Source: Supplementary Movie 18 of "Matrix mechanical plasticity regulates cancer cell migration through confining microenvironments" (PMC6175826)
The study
The authors embed human MDA-MB-231 breast cancer cells in nanoporous gels of alginate and reconstituted basement membrane. The gels have similar stiffness but differ in mechanical plasticity, meaning how much deformation stays after a force is removed. They test what plasticity does to cell shape and behaviour.

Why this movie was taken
It belongs to the experiments on forces between cells and gel. The gel is the high-plasticity version, with 0.2 µm fluorescent beads embedded as markers of the matrix (white/grey). Cells express RFP-LifeAct, which labels actin filaments (red), and are stimulated with EGF (50 ng/mL). It is a confocal recording shown as a rendered 3D volume whose viewpoint and zoom change; apparent shifts can come from the view. The yellow outline is probably a display plane added by the software. Scale bar about 30 µm in the first frame and 20 µm in the last. The printed clock is hard to read and the frame interval is not known. The movie may have more than one part.

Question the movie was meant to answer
Does the gel around the cells move, and if so where and in which direction relative to each cell?

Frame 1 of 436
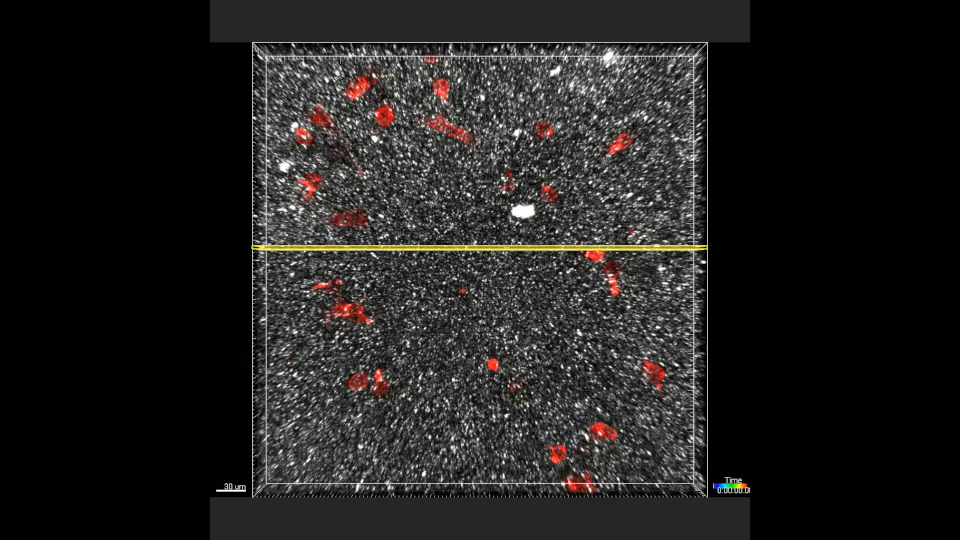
Single breast cancer cells sit in a gel whose pores are far smaller than they are, so to spread or move they must deform the matrix, or degrade it. In MDA-MB-231 cells generally, EGF signals through its receptor to Rac, Arp2/3 and cofilin to drive actin polymerization, which pushes the membrane outward, while myosin II pulls on actin that integrins can couple to the basement-membrane ligands. Alginate is not cut by mammalian proteases, so mechanical force probably matters most here. In a high-plasticity gel, weak crosslinks can yield and leave part of each push or pull as permanent deformation. The embedded beads will report this: beads moving away from a cell indicate pushing, beads moving toward it pulling.

At the start, the cells are scattered, mostly single, and already varied in shape. Some are rounded, with LifeAct concentrated in a rim that fits a cortical actin shell; others are elongated or extend short actin-rich protrusions, and one appears to send out a long, thin process. So part of the population has already polarized within the gel. Beads fill the matrix between cells, with a few bright clumps that are probably aggregates. A single time point cannot show force or its direction, and the beads' radial streaking is perspective, not matrix flow.

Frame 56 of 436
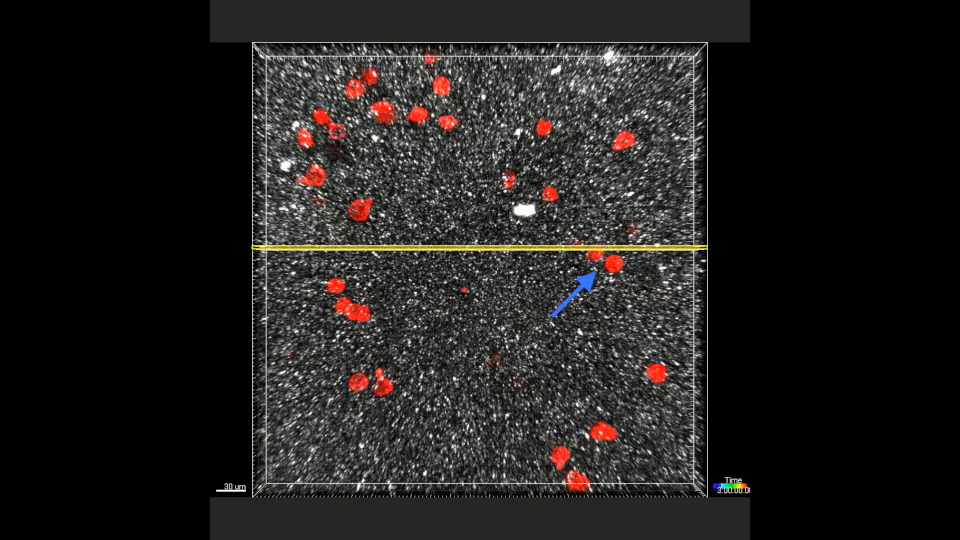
The cells shift from protruding to rounding up: within about the first 1.5 of 3 hours on the clock, most elongated cells retract their processes into compact bodies, then change little. The arrowed cell draws its tail into its body, mostly between 1:20 and 1:40, and becomes nearly spherical, while one long profile resolves into two round cells, probably neighbours that had lain end to end. A few cells keep a short blunt point.

LifeAct brightens as cells compact, fitting the same actin packed into less volume, perhaps with a denser cortex. Probably myosin II tension is outcompeting Arp2/3-driven protrusion and adhesions are letting go. Near-simultaneous rounding argues against mitosis as the general cause; a shared trigger such as acute EGF or imaging stress is more likely, but undetermined. One small cell loses most of its LifeAct signal within a single 10-minute step, at about 2:30–2:40, and a faint remnant stays in place, which fits lysis better than crawling away.

The gel does not flow in bulk. Beads around the arrowed cell's retracting tail stay where they were, with no shift above about 0.1–0.2 µm once overall drift is removed, so the tail let go of this gel rather than hauling it in.

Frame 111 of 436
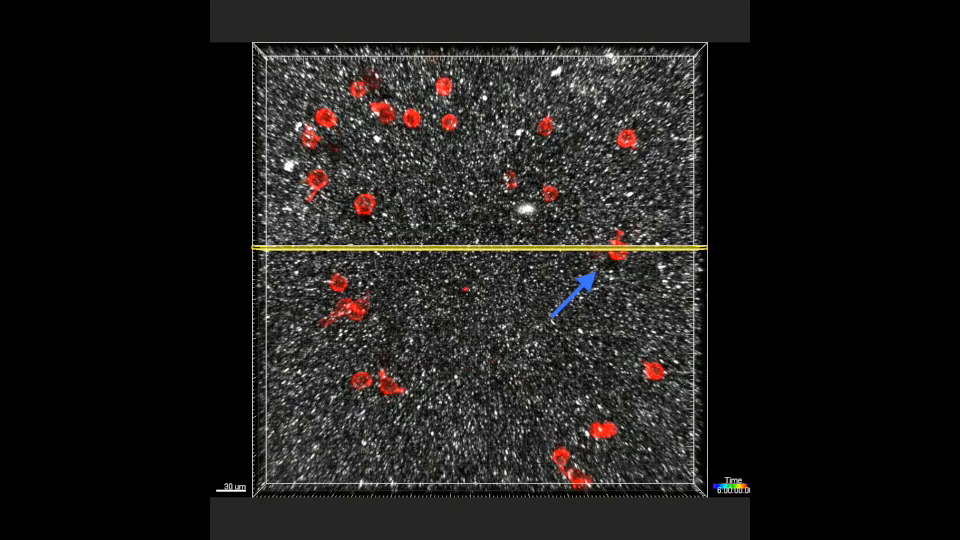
The arrowed cell begins to migrate while other cells probe the gel again. Between about 3:00 and 6:00 it puts out a narrow LifeAct-positive protrusion and its body creeps about 14 µm in that direction, over half a cell diameter. From about 4:40 a dark, bead-poor pocket is clear behind it, between the cell and the fixed patch of bright beads that marked its old tail, so the vacated gel is not closing at once.

Other rounded cells re-extend processes, so the earlier rounding was reversible. One cell extends a spike, shortens it, extends again, then rounds up by 5:50, fitting actin polymerization alternating with retraction or failed adhesion. A clustered group sends a long process out on one side from about 4:10; beads there move roughly 1 µm toward the cells as it forms, a first sign of pulling. Beads around the arrowed cell shift by at most about half a micrometre, too little to read confidently.

Two compact cells lose most LifeAct quickly and leave faint remnants in place, the arrowed cell's neighbour at about 3:00–3:20 and one in a cluster at 3:40–3:50, suggesting death. In surviving round bodies LifeAct now outlines a cortical rim. The bead field converges smoothly on the view's centre and a large clump dims, fitting axial drift of the sample, not matrix flow.

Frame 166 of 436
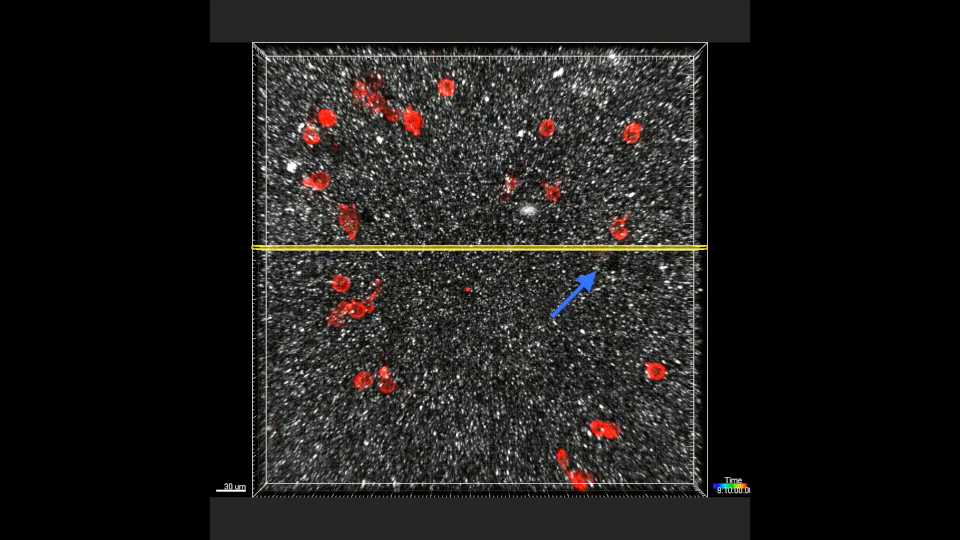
Two cells now move their bodies through the gel, leaving vacated space open. Between about 6:00 and 9:00 the arrowed cell follows its narrow protrusion for another 18 µm or so, fastest at 7:00–7:30, and its trailing end lets go at about 8:30. The bead-poor pocket behind it, already present, enlarges and persists. Beads ahead of and behind it move by no more than about 0.2 µm during this advance, so it slips through without obviously dragging or shoving the gel, at least in this projection through all depths.

A second, rounded cell moves about 25–30 µm between 6:30 and 7:00, opposite to the side it had been probing, and leaves a dark pocket. It enters space that its own elongated body had filled at 0:00, so it may have reused gel it had already opened. A neighbour's process then touches it at about 8:10–8:30; after the contact ends it moves back and elongates, perhaps a contact response.

Lasting pockets fit plastic deformation, although local proteolysis of the basement-membrane component could help. Between about 7:20 and 8:10 another cell crosses along an actin-rich strand to its neighbour and one larger body remains; contact or overlap is likelier than fusion. Many other cells only probe or stay round.

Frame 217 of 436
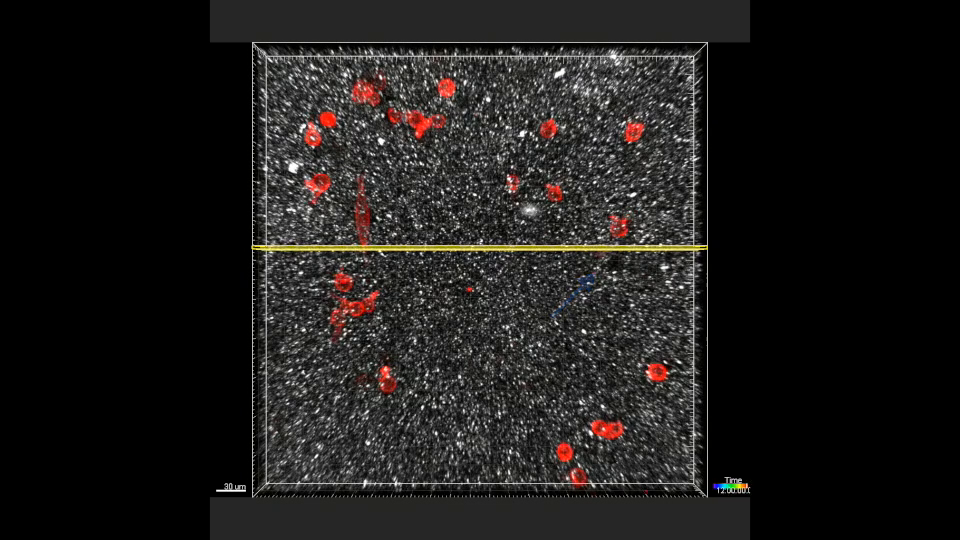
One cell pulls hard on the gel as it stretches into a spindle. Between about 9:10 and 12:00, the cell that earlier shifted and left a pocket roughly doubles its length, to about 70 µm, tapering at both ends as it edges toward that pocket. From about 9:30, beads beyond both tips move along its axis toward the cell: the nearest by about 5–7 µm, those roughly 20–30 µm away by 2–3 µm, and those 60 µm away by about 1 µm, while beads at its sides barely move. Opposed inward movement at the two poles is the signature of a contractile cell anchored at both ends, probably actomyosin tension carried through integrin adhesions. In collagen too, spindle-shaped MDA-MB-231 cells contract the matrix, with the largest displacements at their poles [PMC3316584]. The beads are still being drawn in at 12:00, so how much would stay after release is unknown. LifeAct dims, fitting actin spread through a longer, thinner body.

The arrowed cell barely advances and its neighbourhood shows no comparable pull; its pocket stays open. Two strand-linked cells separate into round bodies. A round body appears beside a cluster by 12:00, near where a cell had left around 7:40, by return or division. One round cell shrinks by about 10:20, then loses LifeAct in place over about 40 minutes, suggesting death.

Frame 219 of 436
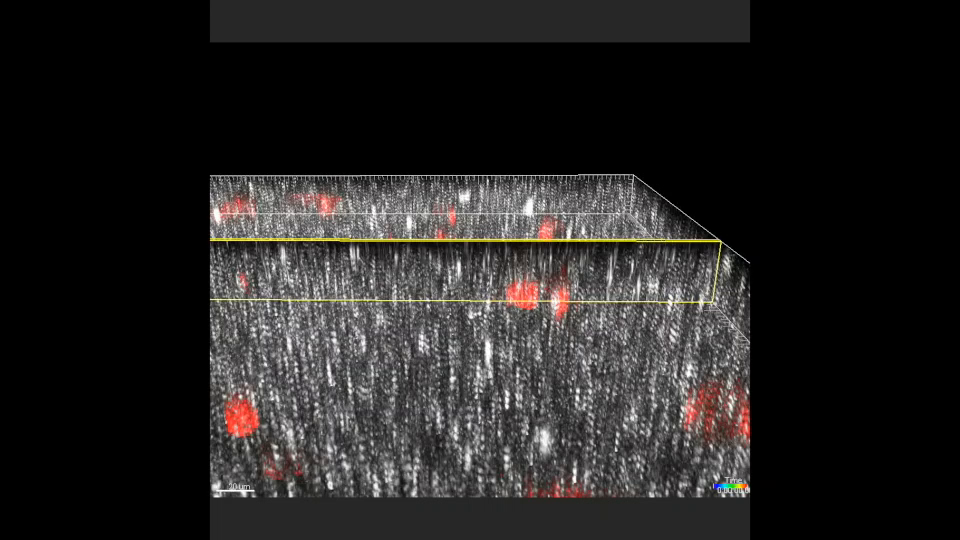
The cells have not changed abruptly here. The clock returns to zero and the same preparation, probably the same volume, is now seen obliquely and closer, so the shapes belong to the start of a recording and do not follow from the 12:00 state. The spindle cell and the lasting pockets should not be read as having vanished.

From this angle, the LifeAct-positive cells lie at different depths with beads around them, as expected for cells enclosed by matrix rather than spread on a surface. A compact cell sits beside a narrower one near the display plane, while others form broader, fainter bodies. Confinement on all sides means any advance, including along the depth axis, must displace or open gel. This view could therefore test whether cells that faded earlier had moved in depth.

Cells and beads look stretched along depth, mostly from poorer axial resolution, so that elongation is not polarity or matrix alignment. One time point shows neither pushing nor pulling.

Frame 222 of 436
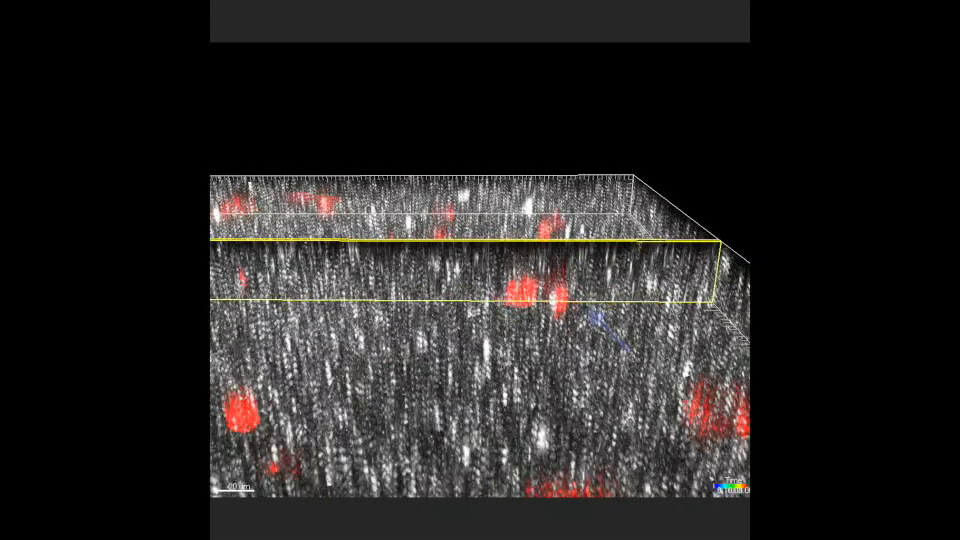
The cells remodel their actin over the first 10-minute step without clearly moving. The compact cell beside the narrow one becomes slightly asymmetric, with a faint basal extension. A cell farther back broadens to one side, and the larger cell at the near edge redistributes its LifeAct into a denser streak. A dim cell near the compact one in the foreground gains a small actin-rich spot. Actin turns over in seconds to minutes in other cells, so these changes fit early protrusion or cortical rearrangement, though changes in overlap or depth could contribute.

The arrow marks the narrow cell and the bead-filled gel next to it, presumably to follow that cell and its matrix. Beads and cells in the foreground shift together by about 3 µm in this one step, which fits the sample settling rather than push or pull. Any real gel deformation must show as bead movement beyond this shared shift, and none is yet evident at the arrow.

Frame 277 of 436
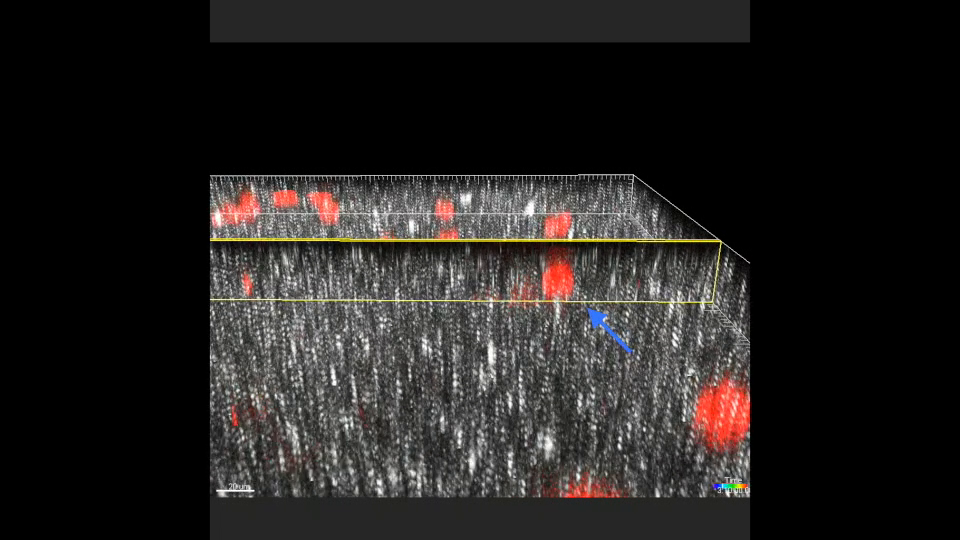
The cells pull in and round up over about three hours, repeating the early rounding seen from above, which supports this being the same recording from another angle. The narrow cell beside the arrowed gel withdraws its lower extension and is nearly round by about 1:40. The spread cell at the near edge compacts sooner, by about 1:10, with denser LifeAct, and both then hold their shape. This fits cortical myosin tension exceeding protrusion and adhesion, though myosin is not imaged.

Bright beads beside the narrow cell's withdrawn end stay behind as the body rounds away, so the gel was not visibly dragged in with it. Adhesion there was probably weak or released. No outward or inward bead movement clearly exceeds the shared drift.

Two compact cells lose most LifeAct abruptly, the foreground one around 2:10–2:40 and the narrow cell's neighbour around 2:40–3:10. Faint remnants linger and neither is seen travelling in depth, so lysis now seems likelier than departure, but is unproven.

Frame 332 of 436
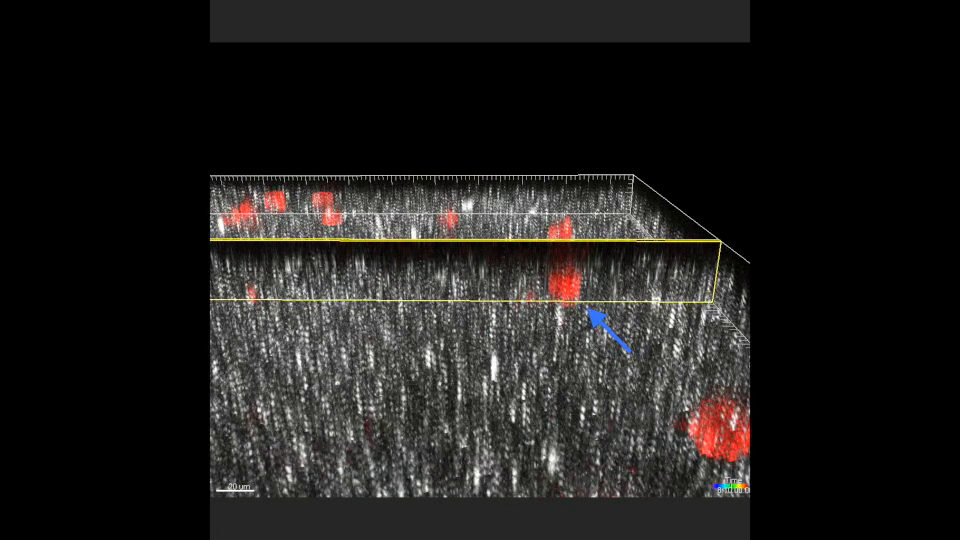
The narrow cell starts to leave its place, and other survivors probe the gel again. Between about 3:10 and 6:10 its near body shrinks somewhat while a dim LifeAct-positive strand appears behind it toward the display plane. Seen from above at the same clock times, this is the arrowed cell sending a narrow process across that plane and creeping about 14 µm after it. The strand leads toward a brighter body farther back, but that body has been there since 0:00 and is another cell lying in line. The bright beads at the narrow cell's old base stay behind, apart from the shared drift and at most about half a micrometre, so it has not dragged that gel along.

The large near-edge cell stays round until about 4:10, then broadens, and from about 5:10 holds a short LifeAct-positive protrusion on its inward-facing side. Its LifeAct becomes dimmer and patchier, fitting loosening of the compact cortical shell, though bleaching may add to this. Actin polymerization there now probably exceeds cortical tension locally.

The remnant beside the narrow cell keeps fading in place, supporting lysis. The foremost cell probably slips out of view with the drift: the cell lying there when seen from above survives.

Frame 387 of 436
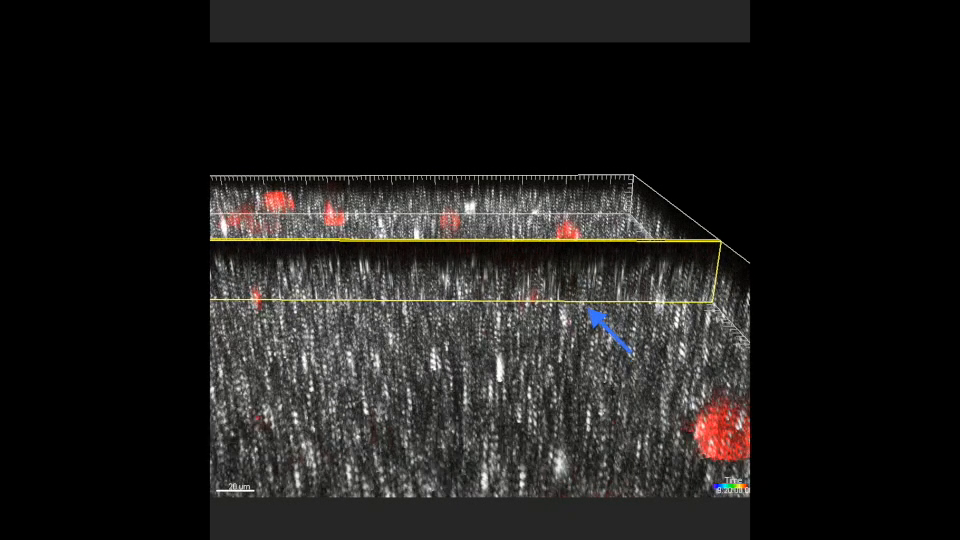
The arrowed narrow cell empties out of its place in the gel by migrating past the display plane. Its near body narrows from about 7:10, shrinks faster after 7:40 and is gone by 8:50, at the same clock times that the view from above shows its trailing end crossing that plane with the cell intact beyond it. So this is departure, not death: the cell probably extended through the gel, then myosin contraction brought its body along. The plane probably hides it from this angle. The body that stays visible farther back is a separate neighbour, about 120 µm away, which repeatedly puts out a short process to one side; it neither received nor became the moving cell.

A dark, bead-poor pocket remains where the narrow cell lay, and the bright beads at its base follow only the shared drift of about 3 µm. The gel therefore neither visibly refills the space nor collapses inward, fitting plastic deformation. Displacement at the cell's front cannot be judged from this angle.

Farther back, one lobe of a two-lobed body crosses to its neighbour around 7:40 and merges with its outline, repeating the contact or overlap seen from above. The near-edge cell stays put with a weak protrusion.

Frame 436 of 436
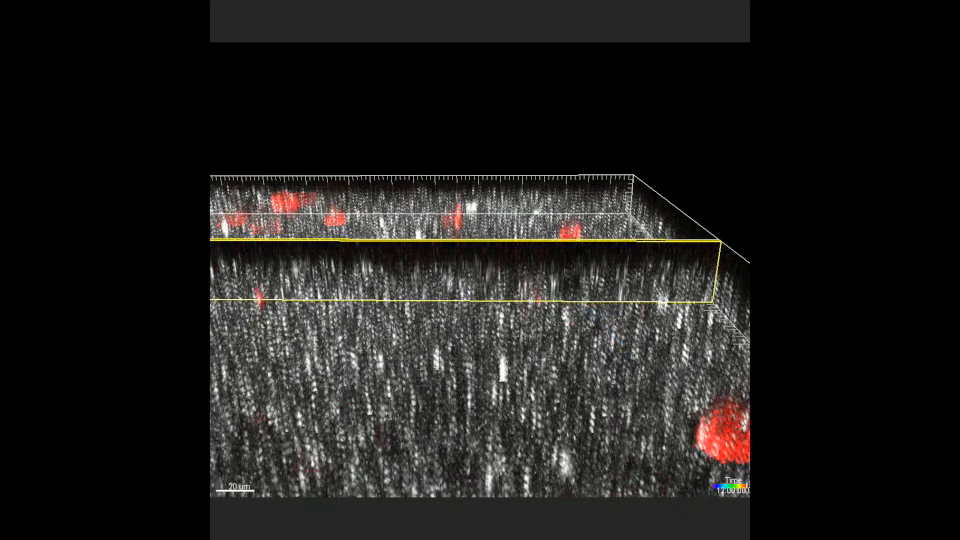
The near-edge cell pushes out, holds, then gives up its protrusion. Its LifeAct-positive process lengthens after 9:20, reaching roughly 10 µm by about 10:10, persists to 11:10 and is gone by 11:30, leaving a smooth, round body. Actin assembly probably sustained the tip for over an hour before cortical tension or failed adhesion withdrew it, without the body following. Beads beyond its tip show no local movement above about 0.1 µm once the shared drift of about 2 µm is removed, so this process neither pulled nor pushed the gel measurably.

The gel near the arrow keeps its dark, bead-poor pocket, more than three hours after the cell began narrowing there, again fitting plastic deformation. The neighbouring cell farther back remains compact.

Still farther back, one cell extends a process sideways by 12:00 and another becomes narrower with denser LifeAct, so some cells are still remodelling late. The spindle cell, which draws the gel in at these same clock times when seen from above, lies outside this view. So the absence of bead movement here applies to round or briefly probing cells, not to every cell in the gel.

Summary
Each breast cancer cell is enclosed by gel with pores much smaller than itself, so it must deform or degrade matrix to move. EGF-stimulated actin assembly probably drives protrusion, with myosin contraction pulling on the gel or bringing the body forward, though neither was tested. The clock runs 0:00–12:00 twice: the same recording from above, then obliquely, since matching cells change in step.

By about 1:30, most elongated cells had retracted and rounded. From about 3:00, several sent out thin LifeAct-positive processes again, often transiently. The arrowed cell crept about 14 µm by 6:00 and another 18 µm by 9:00, leaving a bead-poor pocket, clear from 4:40 and still open at 12:00. In the oblique view its near body vanished by 8:50 because it had passed the display plane; the body farther back is another cell. A second cell jumped 25–30 µm between 6:30 and 7:00, then from 9:10 stretched into a 70 µm spindle that pulled the gel in at both ends. At least four cells lost LifeAct in place. Most others stayed round or only probed.

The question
Yes, the gel moves, but locally and mainly around one cell. Between about 9:30 and 12:00 (frames 172–217), beads beyond both tips of the spindle cell moved toward it along its axis: about 5–7 µm nearest the tips, 2–3 µm at 20–30 µm, about 1 µm at 60 µm, with little movement at its sides. That is pulling. Beads also moved roughly 1 µm toward a cluster as it formed a process (3:00–4:30). Around round cells and the near-edge cell's process, nothing exceeded about 0.2 µm, and around the arrowed cell at most about half a micrometre, near the detection limit. No clear outward push was found, but the view from above adds up beads at all depths and could hide small ones. The gel did not flow in bulk; shared shifts fit sample drift. The arrowed cell's lasting pocket fits plastic deformation without proving it, because a gel set around a cell could keep a cavity even if elastic.

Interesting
1. Many cells rounded almost together, then some re-extended. This could be a shared response to acute EGF, handling or light, with later adaptation. I am confident of the rounding, not its cause. Compare no-EGF and low-light controls, and image myosin activity.

2. The strong puller was the elongated cell, while the arrowed cell travelled over 30 µm with little bead movement. Pulling may depend on anchorage at two poles, whereas advance into an opened path may need little traction. Confidence is moderate for the pull, low for the rule, from one cell each. Blebbistatin during spindle elongation should release the pull, and the unrecovered displacement would measure plasticity.

3. The second cell moved into space its own body had filled at 0:00, then edged back toward the pocket it had left. Vacated space may guide later movement, a kind of matrix memory. Confidence is low. Laser-cut cavities in low- and high-plasticity gels, with and without protease inhibitors, would test preference.

